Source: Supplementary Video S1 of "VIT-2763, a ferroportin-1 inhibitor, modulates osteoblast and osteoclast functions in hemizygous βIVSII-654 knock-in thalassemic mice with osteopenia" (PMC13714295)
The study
The authors culture bone-forming and bone-resorbing cells from wild-type and beta-thalassemic (B654) mice and test how the oral ferroportin-1 inhibitor VIT-2763 affects them. For osteoclasts, bone marrow cells are grown with M-CSF and RANKL, which drive precursors to become multinucleated osteoclasts.

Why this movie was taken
It follows living primary osteoclasts from day 6 to day 7 of culture, on a Tomodish. The mouse genotype is not stated for this movie, and no drug treatment is mentioned. Imaging is label-free holotomography: there is no dye, and grey level reports refractive index (brighter is higher; printed scale 1.332 to 1.383). Single panel, one field. An image was taken every 20 min for 8 h; the printed counter gives 25 time points, from 00:00:00 to 08:00:00, and the file may repeat images. Scale bar 15 µm.

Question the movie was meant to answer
What happens to the osteoclasts in culture between day 6 and day 7, in shape, texture and attachment?

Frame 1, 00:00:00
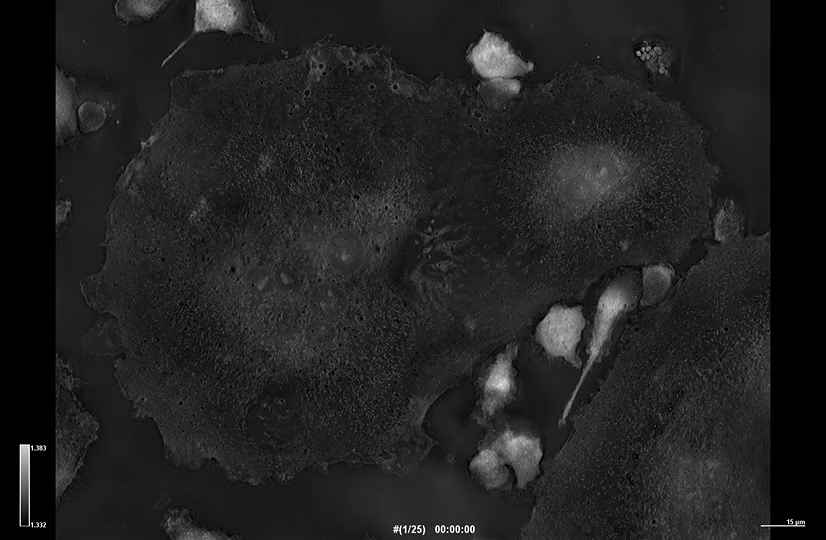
The main cell here is a mature osteoclast, a syncytium built when mononuclear bone-marrow precursors fuse. M-CSF keeps those precursors alive, while RANKL drives the NFATc1 programme that makes them fuse and differentiate. On bone, such a cell seals itself down with podosomes and secretes acid and cathepsin K; on a dish with no mineral, it typically flattens behind a peripheral podosome belt. Mature osteoclasts are also short-lived, so the next 8 h test whether this cell keeps spreading and fusing, or loses its hold and retracts or dies.

For now it looks well attached. It spans roughly 200 µm, and its low refractive index over most of its area fits a very thin sheet with a scalloped, lightly ruffled margin. Several round nuclei with dense nucleoli sit in its larger lobe and apparently a few more in the smaller one, each group surrounded by short rods and granules, probably mitochondria and vesicles. A thin, organelle-poor region joins the lobes, perhaps left by an earlier fusion. A second giant cell lies alongside. The small, dense cells around them are probably unfused precursors or macrophages, still thick and compact, and one vesicle cluster resembles the remains of a dead cell.

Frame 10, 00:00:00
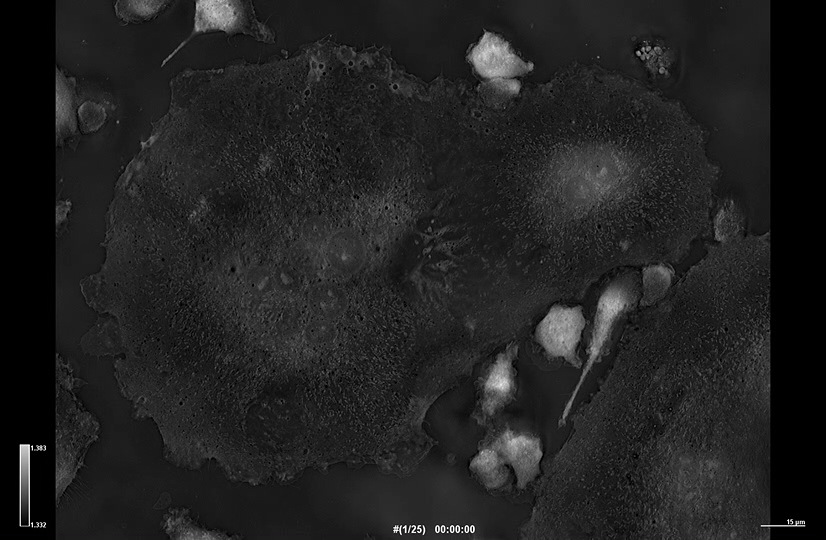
The osteoclasts have had no time to act. The printed clock still reads 00:00:00 and every cell, nucleus and granule sits exactly where it was, so this is the first time point shown again. The stillness says nothing about how stable the cells' adhesion is or how mobile their organelles are; the first real test comes with the 20-min time point.

One feature of this starting state is worth following. Near the lower margin of the large lobe, the osteoclast has a rounded patch, somewhat wider than a nucleus, that holds only a few granules and largely excludes the rods packed around it. It could be a flat vacuole or a locally thinned area of cytoplasm, and a single time point cannot separate these. If it swells, closes or opens into a hole later, that would help show what it is.

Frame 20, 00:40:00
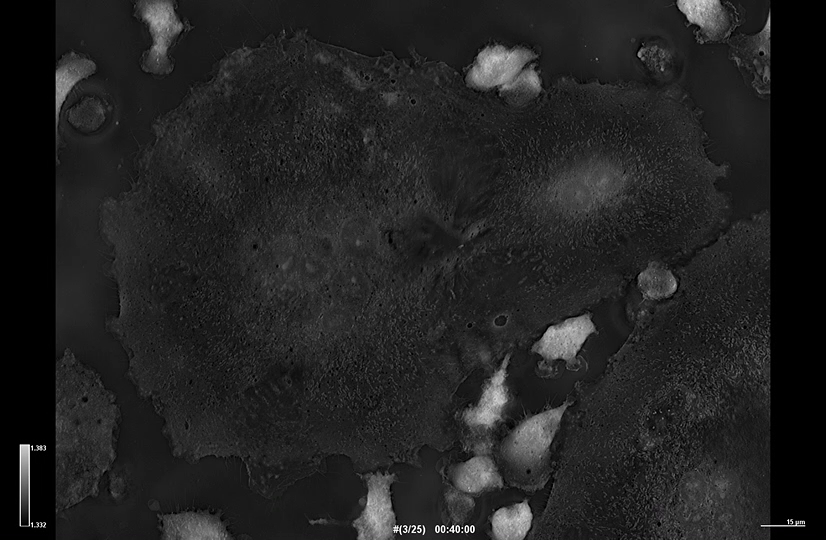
The main osteoclast is holding its spread state by constantly remodelling its edge. It pulls in its upper-left corner and the scallops on its left side, yet pushes a thin lamella from its lower margin and partly fills the notch facing the small cells. Local podosome turnover probably drives this, though no podosomes are resolved. Both nuclear groups persist, and the neck between the lobes has changed from a spray of dense folds to fine streaks, suggesting shifting cytoskeletal tension.

Two round, low-index vacuoles have appeared near the neck's lower margin, perhaps macropinosomes. The organelle-poor patch has lost its round outline and granular streaks now cross it, favouring thinned cytoplasm over a vacuole.

The small cells are far more motile: the long tail was gone by 20 min, and neighbours changed shape and position. One small, compact cell between the two giants had become a flat, hazy patch against the smaller lobe's margin at 20 min; by 40 min it is no longer distinct and the giants' edges nearly meet there. That favours fusion or slipping beneath the lobe over simply leaving, but 20-min sampling cannot prove either.

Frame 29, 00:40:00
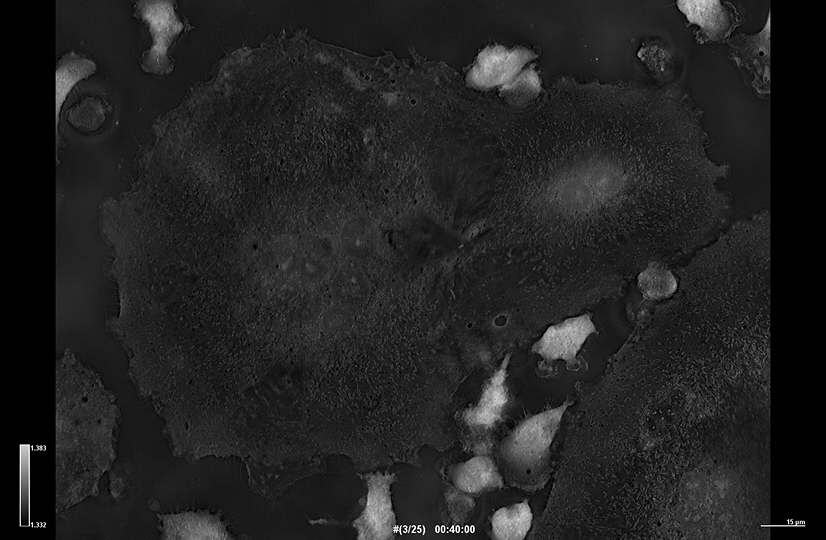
The osteoclasts have not acted in this interval. The clock still reads 00:40:00 and every margin, nucleus and organelle is in the same place, so this is the same time point repeated and says nothing about the stability of their adhesion.

The held view does show how the large lobe is organised. Its nuclei lie close together with distinct nucleoli, and the short, probably mitochondrial rods fill the cytoplasm around them but thin out toward the margin. Near the upper edge the cell also holds several small, round, low-index vesicles. Their index is too low for lipid droplets, so they are probably fluid-filled endosomes or macropinosomes, which would fit active uptake at a ruffling edge. Beside the nuclei, the neck contains an irregular, low-index cleft that could be very thin cytoplasm, a fold or a small gap. Whether it widens or closes at the next time points will help show if tension is pulling the two lobes apart.

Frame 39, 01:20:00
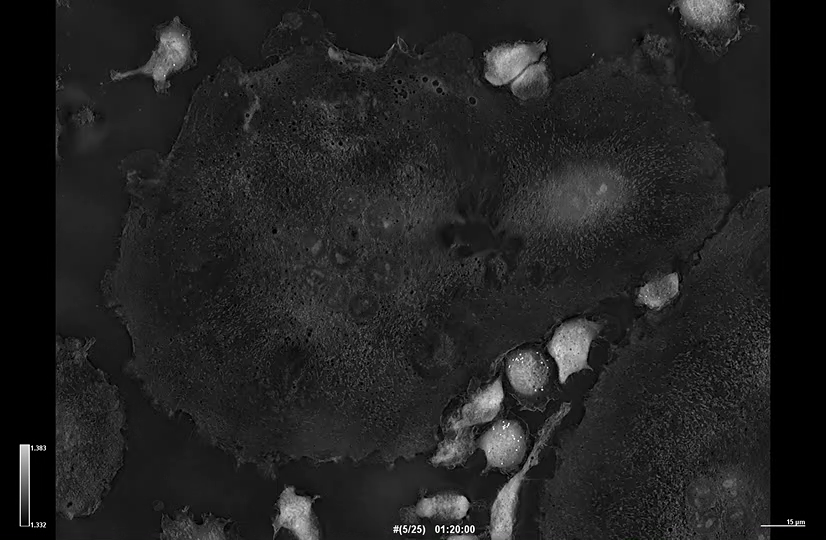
The osteoclast remains spread while its upper margin shifts from fine scalloping to vigorous ruffling. By 01:20 it has thrown up dense folds and thin, rounded lamellae there, with a row of round, low-index vacuoles just beneath. That arrangement strengthens the macropinosome reading: actin-driven ruffles probably fold back and trap medium. The vacuole near the neck's lower margin crumpled by 01:00 and is no longer distinct, as expected if such compartments shrink or fuse.

The neck does not open steadily. At 01:00 its cytoplasm converged on a dense pucker with radiating streaks; by 01:20 a broader, lobed, organelle-poor area lies there. Local contraction followed by relaxation or thinning could explain this, but a true perforation cannot be excluded. Both nuclear groups persist, so the lobes have not separated.

Two rounded small cells between the giants now carry high-index granules, possibly lipid droplets, though a focus shift could help reveal them. Their rounding alone shows neither division nor death, and no fusion is resolved.

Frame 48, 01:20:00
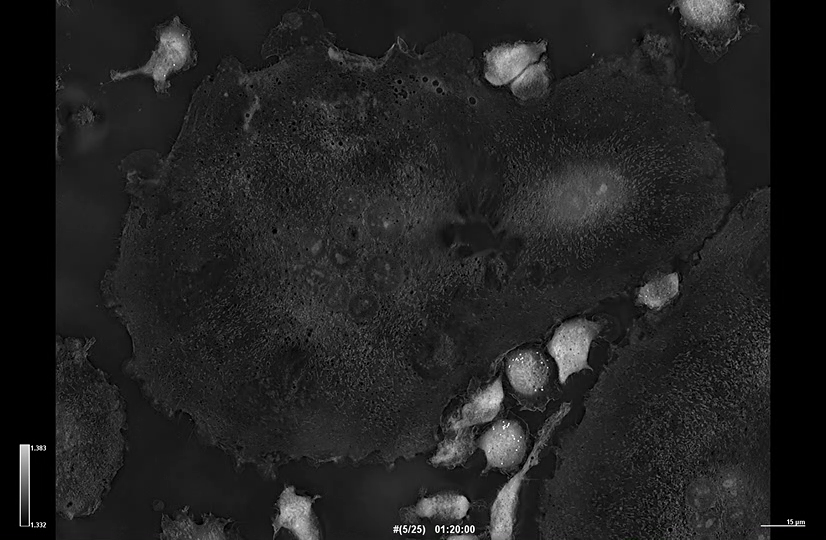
The osteoclasts have had no time to act: the clock still reads 01:20:00 and every ruffle, vacuole and nucleus is unchanged. This repeat of one time point says nothing about the stability of their attachment.

The held view does show how differently the two lobes are built. In the smaller lobe, the cell heaps its nuclei and cytoplasm into one hazy, higher-index dome, and the probably mitochondrial rods radiate from it toward the margin. That pattern suggests microtubule tracks spreading from around the nuclei, though microtubules are not resolved here. In the larger lobe, the nuclei lie in a flatter, looser group with less orderly rods around them. The lobes may therefore still keep separate internal organisation, as a recent or incomplete merger of two syncytia would leave. Thin, granular cytoplasm continues beneath the organelle-poor area in the neck, so even if that area is a perforation, it does not cut the lobes apart.

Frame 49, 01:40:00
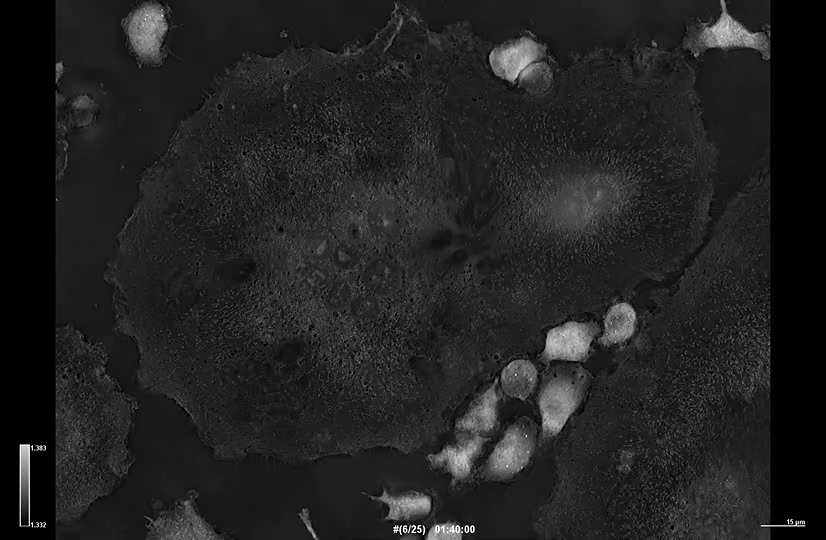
The osteoclast has moved from vigorous ruffling to a quieter edge while staying broadly attached. Most of its upper folds and rounded lamellae have collapsed, leaving one pointed fold, and fewer vacuoles lie beneath. Their decline together fits macropinocytosis driven by bursts of actin assembly, though uptake itself is not visible.

The smaller lobe draws its outer margin facing the neighbour in slightly but advances along its upper margin, over or beneath the vesicle cluster that resembled the remains of a dead cell. The cluster lay outside the lobe at first and was only being reached by its folded edge at 01:20; now it sits inside the cell's outline. The osteoclast has therefore overrun these remains and may be engulfing them, though height cannot be read here. Nuclei also show more clearly in the dome, perhaps because it flattened or focus shifted.

In the neck, the organelle-poor area has broken into several smaller lobes crossed by cytoplasm, which favours shifting thin cytoplasm over a stable perforation.

The small cells gather between the giants. A broader cell occupies the channel ahead of where the elongated one lay, probably the same cell after migrating. One granule-bearing round cell has become elongated, which argues against death; the other remains round. No fusion is resolved.

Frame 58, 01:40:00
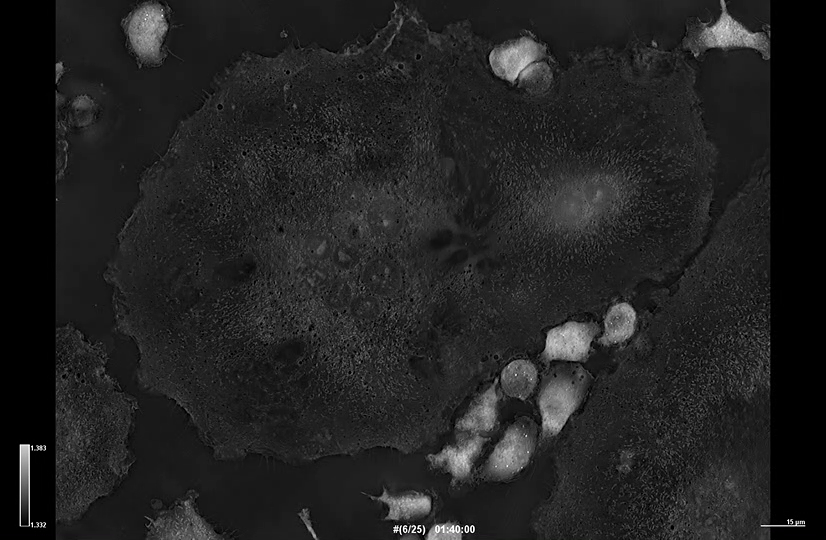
The osteoclasts have not acted in this interval. The clock still reads 01:40:00 and every margin, nucleus and organelle is unchanged, so this repeat says nothing about adhesion or organelle motion.

The held view does bear on the large lobe's health. Its clustered nuclei keep smooth, round outlines, and none shows the dense, shrunken chromatin expected in apoptosis, so the withdrawal of the ruffles looks like edge remodelling rather than early death. Their nucleoli differ: some nuclei hold one large wedge-shaped body, others several small ones. In other work, nuclei sharing an osteoclast can differ in transcriptional activity, which might contribute here, although the optical section could also produce the difference.

Two organelle-poor patches lie toward the outer part of the rod-rich cytoplasm, and the probably mitochondrial rods skirt them. Both could be locally thinned cytoplasm or shallow vacuoles; whether they move, fill or enlarge by 02:00 will help distinguish these.

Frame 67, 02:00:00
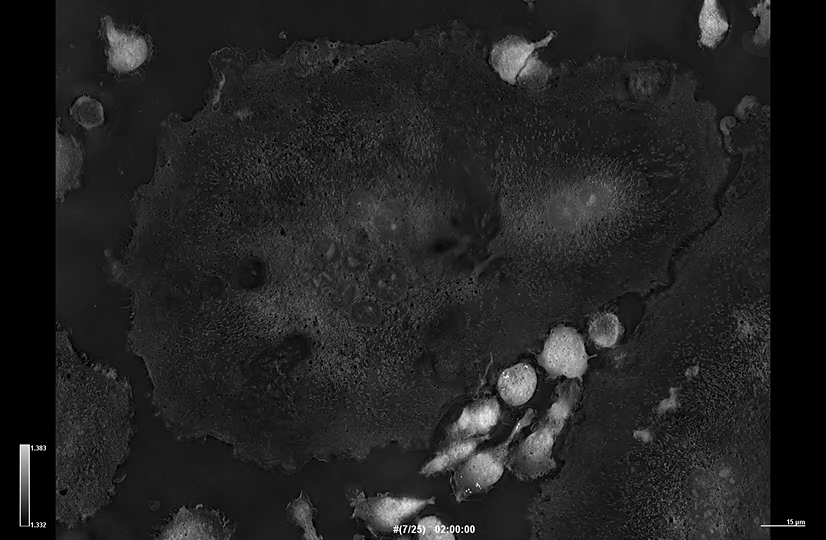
The two osteoclasts have closed most of the space between them. The smaller lobe has pushed its outer margin forward and the neighbour has advanced to meet it, so only a narrow, winding cleft remains. Such close apposition precedes fusion (DC-STAMP is needed for it in other work), but the cleft is unbroken, so this is contact, not fusion.

The main cell has meanwhile withdrawn its left margin, leaving a small remnant outside, and roughened its lower edge. Spreading on one side and release on the other suggests a shift in adhesion rather than general detachment.

In the larger lobe, one organelle-poor patch has become rounder and sharply rimmed, which now favours a vacuole or deep invagination; the lower one is larger and creased. The neck keeps its thin areas and gains a denser ridge, probably a fold under tension.

The small cells keep reshaping, and one granule-bearing cell has extended a process containing granules, evidence that it is alive.

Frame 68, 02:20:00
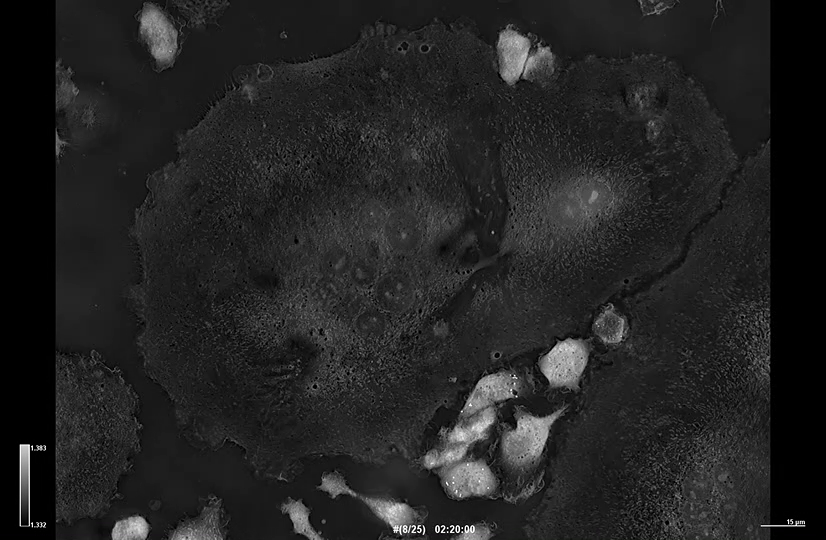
The osteoclasts stay closely apposed without merging. The cleft between the smaller lobe and its neighbour has straightened as both margins smoothed, yet remains continuous, so contact alone has not produced fusion in this interval. Elsewhere, the main cell has lost the remnant outside its left margin and smoothed its upper-left edge, consistent with completed local release rather than wider detachment.

In the neck, the thin areas have lengthened into an organelle-poor band beside a taut ridge, and the smaller lobe's probably mitochondrial rods stop sharply along it. Tension between the lobes could do this, but so could two overlapping, unfused cells, making the earlier syncytium reading less secure.

The rimmed patch has faded to a diffuse shadow, weakening my vacuole reading. New round, dense-rimmed vesicles near the upper and lower margins are probably macropinosomes. Below, a rounded granule-bearing cell has apparently elongated into the cluster, while another seems to have withdrawn its process, reversible shape changes typical of living, motile cells.

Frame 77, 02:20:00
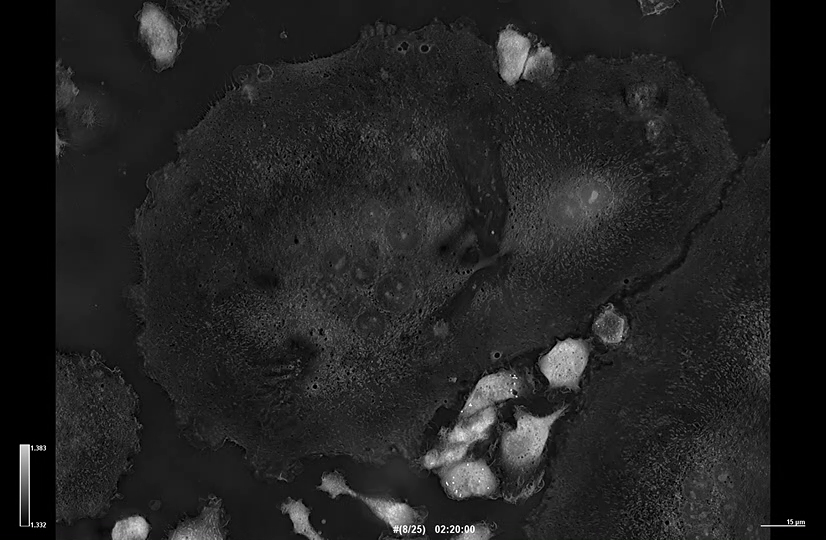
The osteoclasts have not acted in this interval. The clock still reads 02:20:00 and every margin, nucleus and organelle is unchanged, so the persistence of the cleft here is no further evidence against fusion.

The held view does show how the two cells meet. Both keep their probably mitochondrial rods well back from the cleft and face each other with thin, organelle-poor margins. A peripheral actin and podosome belt that excludes organelles could produce this, though neither is resolved. The granular round body sits at the lower end of the cleft, where it may help hold the margins apart.

The smaller lobe shows two clear nuclei in its dome, so if it is a separate cell, it is at least binucleate. Inside its outer upper margin lie two coarse granular clumps. The larger is the dead-cell cluster that this lobe overran; since 01:40 it has moved roughly 10 µm inward while the nuclei stayed in place. That inward movement suggests engulfed cargo or transport along the cell's upper surface, and a single view cannot separate these. The smaller clump beside it could be a piece broken from it.

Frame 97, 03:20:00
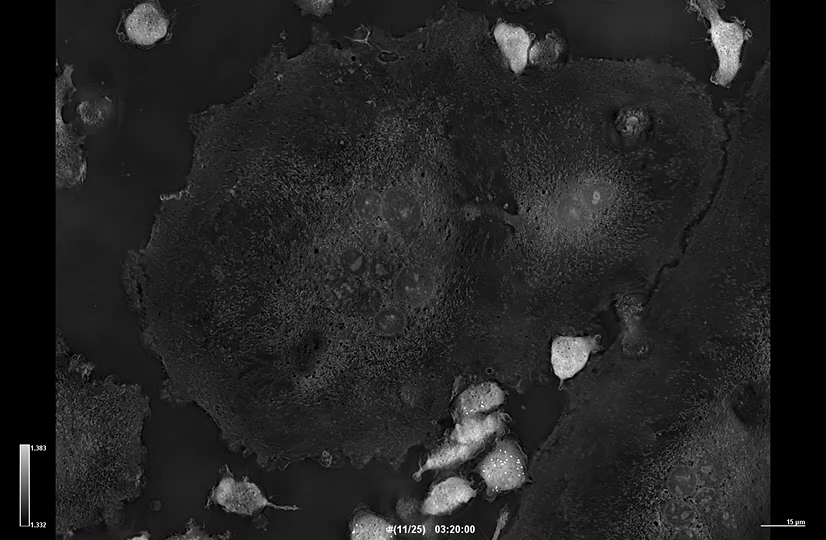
The main osteoclast stays spread for this hour and settles its interior while its edge keeps remodelling. In the large lobe, the nuclei now show smooth, crisp outlines among more evenly dispersed rods, perhaps because the cell flattened there, though a focus change would look similar. Its upper-left edge was smooth at 02:40, then became scalloped and withdrew slightly, while its lower margin advanced beside the small cells.

In the neck, the oblique ridge has become a short strand bridging the lobes, and rods now streak through the thin band below it. That favours some cytoplasmic continuity, although overlapping cells remain possible.

The cleft with the neighbour has narrowed but can still be traced, so no fusion has occurred along it. The round body at its lower end flattened into a hazy remnant by 02:40; it may have spread, been overrun or been taken up, and no longer looks like a firm spacer. In the smaller lobe, one of the two clumps has vanished and the other is compact and rimmed, possibly a phagosome. The small cells keep migrating, and one granule-bearing cell left the cluster and apparently returned.

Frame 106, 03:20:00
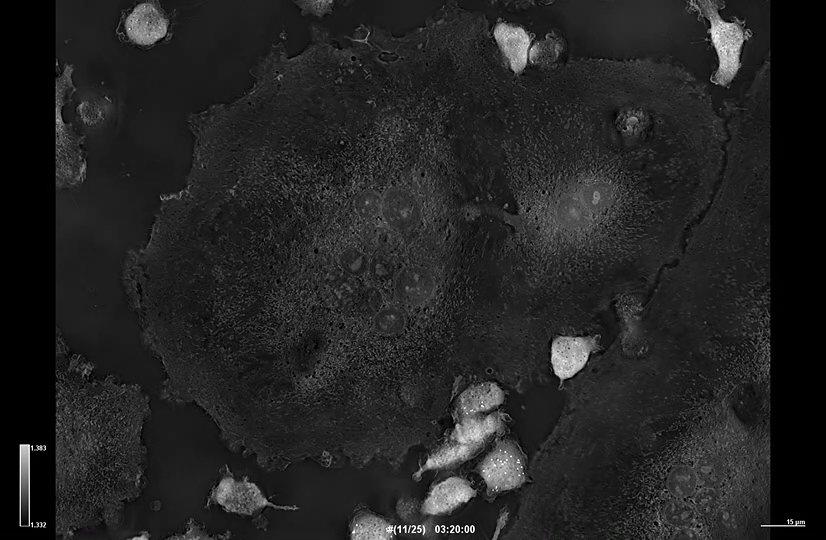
The osteoclasts have not acted in this interval. The clock still reads 03:20:00 and every margin, nucleus and organelle is unchanged, so the uninterrupted cleft and the strand across the neck gain no further support from this repeat.

The held view does show how the large lobe arranges its interior. It groups about eight or nine nuclei of clearly different sizes, which could reflect precursors that joined at different stages, though the optical section may cut them at different heights. The probably mitochondrial rods are mostly short and separate. They crowd around the nuclei and thin out toward the left margin, while tiny low-index vesicles, probably endosomes, lie among them. Short rods alone are no sign of damage, since the nuclei remain smooth and round.

The lower organelle-poor patch persists as a soft-edged hollow with rods curving past it, which still fits thinned cytoplasm better than a vacuole. A small, dense tag on the left margin may be folded membrane left by local retraction.

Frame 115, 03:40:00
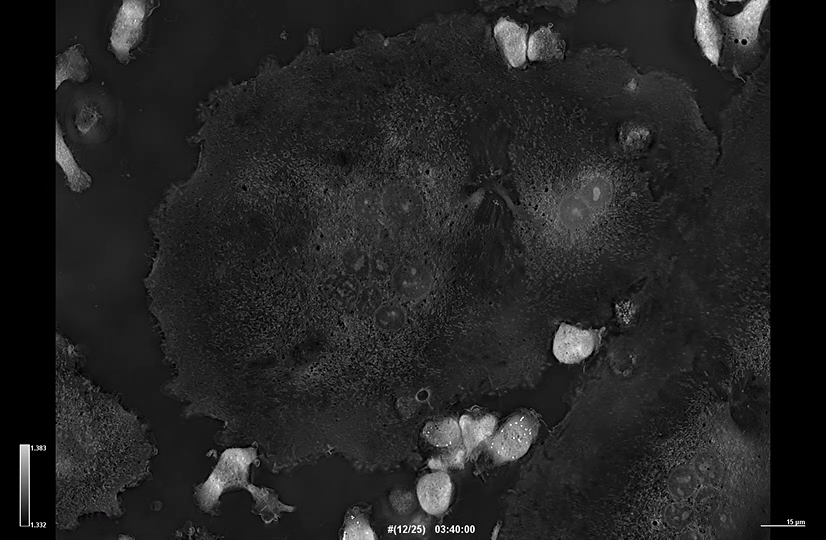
The main osteoclast and its neighbour may have begun to fuse. The cleft, still traceable at 03:20, has disappeared along most of its length by 03:40, leaving a short notch at its upper end, while the gap beside the small cells stays open lower down. Scattered rods, probably mitochondria, now lie in the formerly organelle-poor border zone, as expected if a pore widened quickly and joined the two cytoplasms. Overlapping thin margins could also hide the cleft, so nuclei or organelles crossing over would be stronger evidence; the nuclear groups remain apart.

The strand in the neck has become a pucker with two short arms and fine streaks above and below, suggesting focal actomyosin tension. The left margin has retracted slightly, so remodelling continues there. At the former border, the hazy remnant now resembles a compact cluster of vesicles, perhaps debris or engulfed material. The small cells regroup, and the granule-bearing ones remain distinct rather than fusing.

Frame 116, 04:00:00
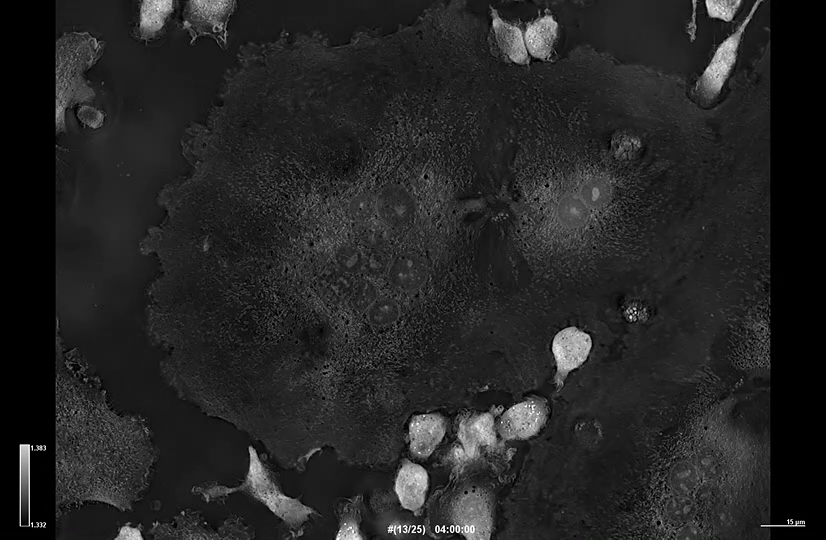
The case for fusion between the smaller lobe and its neighbour has strengthened. The notch that marked the upper end of their cleft is no longer traceable, and one continuous thin sheet now runs between their nuclear groups. A motile small cell has arrived there and covers part of the site, and no nuclei have crossed, so overlap is still possible. The smaller lobe's dome looks less hazy, with two sharply outlined nuclei and radiating rods, as expected if it flattened, though focus could contribute.

In the neck, the pucker has become a star with several arms, consistent with continued focal contraction. The main osteoclast pushes rounded lamellae from its upper-left edge while its lower-left edge retracts into a smooth arc, leaving a folded tag nearby, so adhesion is being redistributed rather than lost.

The rimmed vacuole near the lower margin has vanished, suggesting collapse, emptying or fusion. At the former border, the vesicle cluster shows brighter granules, possibly lipid-rich or condensed debris.

